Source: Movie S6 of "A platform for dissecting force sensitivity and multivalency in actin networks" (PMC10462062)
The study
The authors build actin networks from purified proteins on glass, with no cells. A capping protein complex links pairs of actin filaments by their plus ends, and myosin-5 motors printed in stripes can pull on them when ATP is present. They use this to study how force affects actin-binding proteins.

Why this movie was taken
It tests dimeric full-length α-catenin (human residues 56-906) with motors switched on; recording began after ATP addition. Same TIRF field in both panels: left F-actin (fluorescent phalloidin), right α-catenin (HaloTag, JF646 dye); darker means more signal. Vertical bands are the myosin-5 stripes; α-catenin also sticks nonspecifically to them. The linker complex is not shown. The clock runs 00:00 to 04:59, apparently min:s, over 300 frames (about 1 s each, although Methods say every 2 s). Scale bar 10 µm per the caption, but Methods give 2.5 µm stripes with 17.5 µm gaps, which does not fit that bar, so scale is uncertain.

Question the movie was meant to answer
Once ATP is added, do the arrangement of the actin filaments and the α-catenin signal on them change, and if so where and when?

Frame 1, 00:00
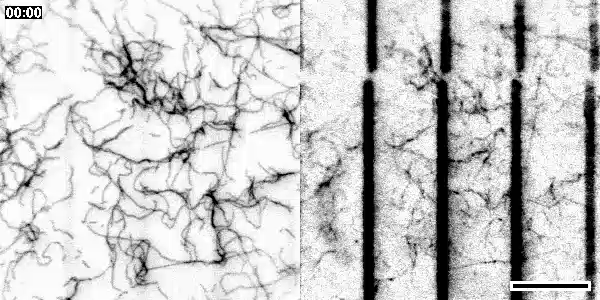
This is a reconstituted contractile system in which actin filaments lie across myosin-5 stripes, and a linker joins pairs of filaments by their plus ends. Myosin-5 steps toward plus ends, so motors fixed to the glass drive each filament minus end first. When the two halves of a linked pair engage different stripes, they should be pulled apart and the span between should come under tension. α-catenin couples cadherin–β-catenin to F-actin at cell–cell junctions, but its homodimer leaves β-catenin and binds F-actin (PMC4957052). Two force effects are known from other work: a bond that lasts longer when the bond itself is loaded, and stronger binding of its actin-binding domain to filaments under about a piconewton of pull (PMC7588232). A soluble dimer should mainly report the second.

At this first time point the network looks mostly slack. Many filaments curve and loop through the gaps, which sustained tension would straighten, though a few spans, including a long one near the bottom, are already fairly straight. ATP is already present, so this is not a true pre-force baseline. Filaments also gather into bundles and dense clusters; the dimer, with two actin-binding domains, probably helps crosslink them, but the frame cannot prove it. α-catenin decorates actin weakly and unevenly, mainly along thicker bundles, where more filaments offer more sites. Nonspecific adsorption hides any actin-bound α-catenin on the stripes, so the gaps are the informative places.

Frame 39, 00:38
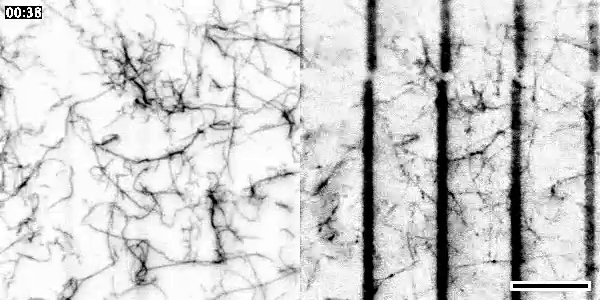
The network now gives way almost everywhere at once. For the first half minute the filaments shift only slightly and take up some slack: the long bundle crossing the central gaps smooths into a more continuous arc. Then, from about 00:32 to 00:38, and fastest over some three seconds, roughly a third of the actin area in the gaps disappears. One arm of the central bundle draws up into a short hook, the filaments linking the lower-centre cluster to its right-hand neighbour vanish, and loops at the left thin out.

The loss is nearly simultaneous from one side of the field to the other. A single overloaded attachment recoiling would affect its neighbours first, so a shared trigger is also likely, perhaps ATP reaching working strength and all the motors starting or letting go together; a fast cascade through a connected network remains possible. The missing filaments may have broken, glided away or lifted out of the TIRF field.

α-catenin moves with the actin, staying along the arc and marking the hook. On actin that keeps its place its level hardly changes (within about 7%), so this first burst of movement recruits little. The stripes meanwhile begin to lose α-catenin, faster from about 00:33 and also where they carry little actin. Stripe actin is almost unchanged and gap label does not dim, so adsorbed α-catenin is probably coming off the stripes, with some bleaching possible.

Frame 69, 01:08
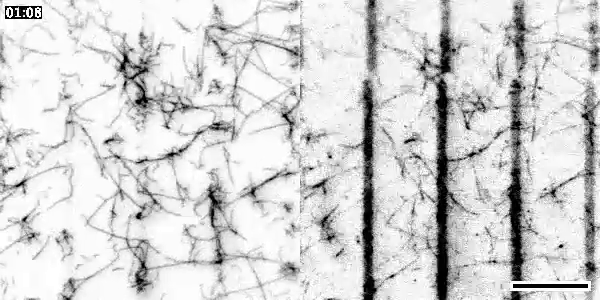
The network now shifts from abrupt failure to steadier reorganisation: slack spans draw straight while poorly connected actin breaks away or gathers into clumps. In the gap left of the central arc, a sagging strand becomes a taut-looking line by about 00:58, and the right-hand bundle straightens and lengthens. The long strand running parallel to the stripes separates near its middle, the folded hook shrinks to an isolated fragment, and the upper cluster compacts. Motors probably pull in slack where filaments remain connected across stripes; where connections fail, crosslinked pieces are left as islands. Actin also begins to collect on the stripes themselves, where myosin-5 probably catches released filaments.

α-catenin stays on the arc and bundle and becomes clearer along the newly straight strand. Actin also darkens there, and across the gaps α-catenin on actin that keeps its place is unchanged, so bundling or closer approach to the glass explains the local gain better than force-enhanced binding. Straightening has so far happened without general recruitment.

All the stripes keep losing α-catenin, including patches with little actin, while label on gap actin holds. Desorption therefore fits best, although bleaching of molecules stuck to the glass could add to it.

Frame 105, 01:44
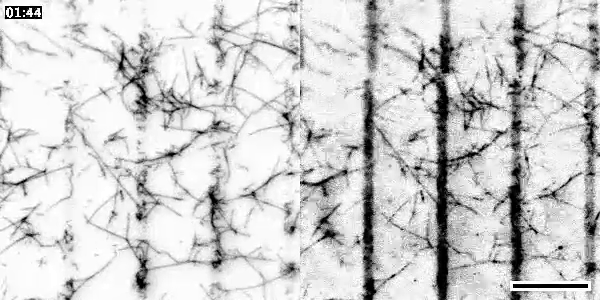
The network is settling into straighter spans, and α-catenin now accumulates on actin across the whole field. Between the first two stripes, the diagonal strand that began straightening earlier pulls into an almost straight line. Its label starts faint and patchy and becomes nearly continuous from about 01:32. The rise begins around 01:25 after a flat period; by 01:44 actin that has neither moved nor thickened carries about 30% more displayed signal. Thin and thick actin both gain, so this is new binding to existing filaments and not only bundling.

Force on the filaments could raise binding in this way. However, the isolated fragment left by the folded hook, with no visible span to a stripe, gains about as much as the straight diagonal, roughly 30%; the clump at lower left also gains, though less. Binding therefore does not single out spans that look loaded. Slow binding or more free α-catenin would raise all actin together, and unseen load on the clumps is not excluded.

The stripes stop fading and stay nearly level, so a change of display contrast cannot produce the gain, and actin stays equally sharp, which argues against focus. The levelling also argues against continuing bleaching of the stripes.

Small actin pieces keep accumulating along the stripes, probably filaments captured by myosin-5. Remodelling is gradual, without another large rupture.

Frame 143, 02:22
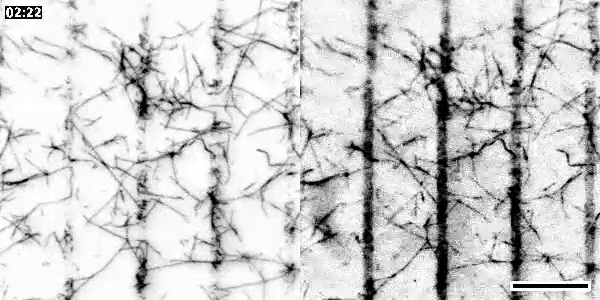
The network is now gaining connections, and the motors drive heavily labelled bundles out of the stripes into the gaps. A strand that leaves the first stripe from about 01:57 meets the diagonal pair near the left end of the arc around 02:03–02:05, probably where the dimer catches it. The pair stays straight and thickens at that junction. Its α-catenin keeps rising, but more slowly than before, as does label on unchanged actin generally, about 7% over this interval.

Two sharply kinked, heavily labelled segments form. One pushes out of the third stripe from about 02:03, touches the arc at 02:13 and stays joined to it from about 02:18. The other emerges from the fourth stripe at about 02:13 and zigzags into the gap within some seven seconds. Myosin-5 probably propels each bundle minus end first, and it buckles where the leading end meets resistance and the gap has no motors to guide it.

Actin and α-catenin come out together, so these bundles arrive already decorated. Their kinks argue against sustained stretching, so tension along the span is not required for strong label. This does not exclude motor force altogether: in other work compression mimicking myosin produces coiled filaments, and α-catenin's actin-binding domain prefers the lattice changes that myosin activity causes (PMC13233326).

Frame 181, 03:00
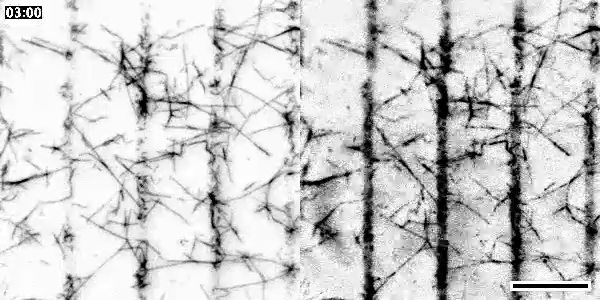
The network is buckling and relaxing locally while many longer spans hold. By 02:35 the kinked segment in the right-hand gap has lost its arm to the fourth stripe, while a thin strand from the third stripe meets its other end. By 02:41 the whole is one straight diagonal ending free in that gap, so the bundle straightens once the stripe that had pushed it lets go. α-catenin and actin are both densest near the free end, which is the old kinked piece, so this label was carried along and not recruited by load. A free end cannot carry a sustained pull between stripes, so straightness alone is weak evidence for tension.

The central arc folds into a step beside its clump from about 02:45, as if motors or crosslinks compress it, and is thinner there by 03:00 though still joined; α-catenin remains on its kinked pieces. From about 02:49 another bent, labelled bundle comes out of the fourth stripe, again actin and α-catenin together.

The diagonal pair stays straight and continues to gain α-catenin slowly with no more actin. The same slow rise, about 5% in this interval, occurs on unchanged actin throughout the gaps, and the isolated hook fragment gains too. Recruitment to existing filaments and arrival of labelled bundles are therefore both going on, and neither is confined to spans that look loaded.

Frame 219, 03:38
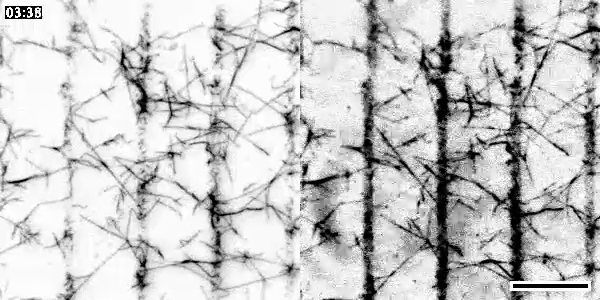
The network is now gaining bridges between stripes, several built from labelled bundles that cross the gaps. In the central gap, a short strand near the third stripe thickens with actin and α-catenin from 03:07, becomes linked to the second stripe by about 03:15, and reaches the cluster on the third by 03:21. To its right, the bent bundle from the fourth stripe lengthens across the gap and reaches the third stripe by about 03:23, covering roughly half the gap in six seconds. Motors probably propel it until the far stripe or a crosslink catches it. Thick segments also appear lower down by 03:19–03:25; the one leaving the second stripe touches its neighbour at 03:21–03:22 and loses it again.

Because actin and α-catenin rise together in these bridges, delivery of decorated bundles explains them. It does not explain everything: unchanged actin elsewhere gains about 7% more α-catenin in this interval, and the diagonal pair shares that slow rise.

Once joined, the central bridge keeps its label to 03:38 with no clear loss or gain, as does the bent bridge at right. Connection between stripes therefore brings no marked extra enrichment over these seconds, though load is unmeasured. The central arc parts from its clump by about 03:19, and both pieces stay labelled, so α-catenin stays after the span is cut.

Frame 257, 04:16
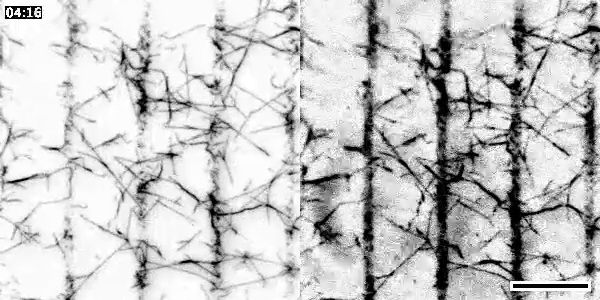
The network now keeps much of its framework while bundles push out, bend and detach locally, and bent pieces again carry strong α-catenin. From about 03:55 a thick, heavily labelled segment projects from beside the second stripe at the foot of the central bridge; by 04:01 it stands as an upright hook, and it keeps that form to 04:16 while its tip wavers. Actin appears with it, so it probably came off the stripe already decorated. In the right-hand gap, the bundle between the fourth and third stripes closes a thin place near its bend after 03:47 and then arches continuously between them. It stays labelled though it spans both stripes without being straight, so motors or crosslinks may hold it without stretching it, or compress it.

Connections also fail: the strand reaching the first stripe at upper left splits around 03:50. Its stripe-side half is almost gone into the stripe by 04:16, taking its α-catenin with it, while the other half remains as a labelled fragment.

The diagonal pair stays straight. Its α-catenin rises only slightly, in step with a gain of about 4% on unchanged actin across the gaps. The free-ended diagonal in the right-hand gap gains as well, by over a tenth, without any hold on the far stripe. Slow field-wide binding plus bundle movement still explains the pattern better than tension along particular spans.

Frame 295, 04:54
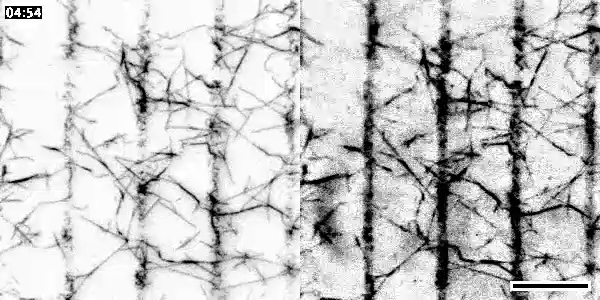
The network is still joining stripes into new bridges, and one of these bears on the force idea. The free-ended diagonal strand from the third stripe touches the fourth briefly at 04:22 and stays attached from about 04:28, probably because myosin-5 or actin at that stripe captured its tip. Its α-catenin then stays level, and the link to the stripe looks faint by 04:54. The test is weak in both directions: the kink near the tip suggests little tension at that end, and label on unchanged actin across the gaps has also stopped rising, so a plateau would hide a small effect.

Lower down, the hooked bundle at the second stripe extends and meets its neighbour by 04:35–04:41, forming a continuous, heavily labelled bridge to the third stripe. It stays stepped and does not pull straight, so the dimer may be joining bundles that were already decorated. The arched bundle to the fourth stripe likewise remains bent and labelled.

Near the end of the movie, actin of any given brightness carries roughly twice the displayed α-catenin it had in the first half minute. Straight spans, bent bundles and isolated fragments all share that gain.

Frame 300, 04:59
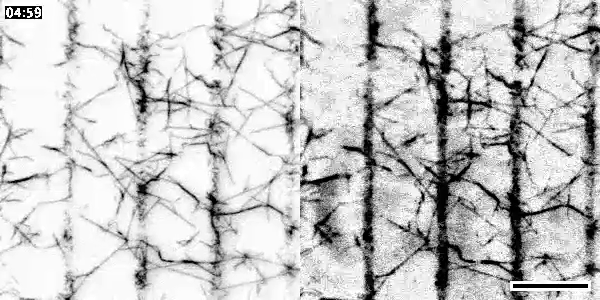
The network holds its arrangement over these last five seconds. The diagonal pair, the stepped bridge to the third stripe and the bent bundle to the fourth keep their shape and α-catenin label, with only flicker-level differences. Their connections probably outlast individual bonds because many motors and crosslinks share the load, though five seconds is too short to show that remodelling has stopped.

Over the whole movie, actin answers the first part of the question clearly: field-wide loss around 00:32–00:38, straightening until about 01:44, then bundles leaving stripes, joining, bending and detaching. α-catenin on gap actin is flat at first, climbs mainly from about 01:25 to 01:46, rises slowly until a little after 04:00 and then levels off. The gain appears at every actin brightness and on filaments that did not move or thicken, so bundling and delivery of labelled bundles cannot account for all of it. It starts nearly a minute after the motion does and includes isolated fragments, so slow binding or more free α-catenin could explain it as well as force. A comparison without ATP, and a measure of load on each span, would be needed to choose.

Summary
Myosin-5 fixed in stripes steps toward plus ends and so drives actin filaments minus end first. Where plus-end-linked filaments engage two stripes, the motors should pull against each other and tension the span between. α-catenin dimers can bind and bridge filaments.

At 00:00 the actin was a mostly slack, looping network with weak, uneven α-catenin. After about half a minute of small shifts, roughly a third of the gap actin area vanished across the whole field at 00:32–00:38, nearly simultaneously, perhaps as motors switched on or attachments failed in a cascade. The stripes lost adsorbed α-catenin from then until about 01:30. Connected strands straightened until about 01:44 while poorly connected actin clumped. α-catenin on gap actin stayed flat until about 01:25, climbed steeply to about 01:46, rose slowly until just after 04:00 and levelled off. From about 02:03, motors drove heavily labelled bundles out of the stripes; some kinked, and some bridged gaps at 03:15–03:23 and 04:28–04:41. The central arc stepped from 02:45 and parted by 03:19. By 04:59 a sparser framework of straight spans and bent bundles linked the stripes.

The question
Both change. Actin goes from slack loops to straighter strands and islands by 01:08, then to inter-stripe bridges. α-catenin roughly doubles, in displayed signal, on gap actin of any given brightness. Filaments that keep their place and brightness gain about 30% between 01:24 and 01:45 and about 70% by 04:54, so this is recruitment to existing actin as well as arrival of decorated bundles. Stripe label barely rises over the steep climb, so display contrast and bleaching do not explain it.

The authors' caption reads the accumulation as a response to tension. The movie is compatible with that but does not show it: the rise starts nearly a minute after the rupture, and an isolated fragment gains as much as a straight span in the steep phase. In other work, α-catenin's actin-binding domain bound more per actin when myosin-5 and myosin-6 pulled against each other, but not with either motor alone, although bundles still formed (PMC7588232). That weakens bundling as the sole cause, though that assay lacked the dimer and plus-end linkers. Load is unmeasured, ATP was present at 00:00 and there is no no-ATP control.

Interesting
1. Many free-ended actin pieces are straight at 03:00 and 04:59, unlike the wavy filaments at 00:00. α-catenin bundling might stiffen them, but in companion Movie S5, whose caption names no α-catenin, spans are already straight by 00:16, so it is not clearly needed. Shortening would also make pieces look straighter. Moderately sure of the change, unsure of the cause. Test: compare bending fluctuations with and without the dimer, without motors.

2. Actin collects along the stripes from about 00:42, clear by 01:08 and slowing after 03:00. Motors probably recapture released filaments; Movie S5 also shows dense stripe actin. There, nearly all gap bridges are gone by 03:00, whereas here the gap actin left after the early loss persists to the end. α-catenin crosslinks may preserve it, though the two samples differ in density. Fairly sure of the gain, unsure of the protection. Test: matched networks with and without α-catenin.

3. A cross-shaped junction beside the second stripe, labelled by actin and α-catenin, is visible at 03:00 and 04:59. Its upright arms come apart at about 04:29–04:49 and realign by 04:59, so any crosslink there is loose or renewable; chance overlap is possible. Low confidence. Test: pull one arm with an optical trap and ask whether the other follows, with dimer versus monomer.

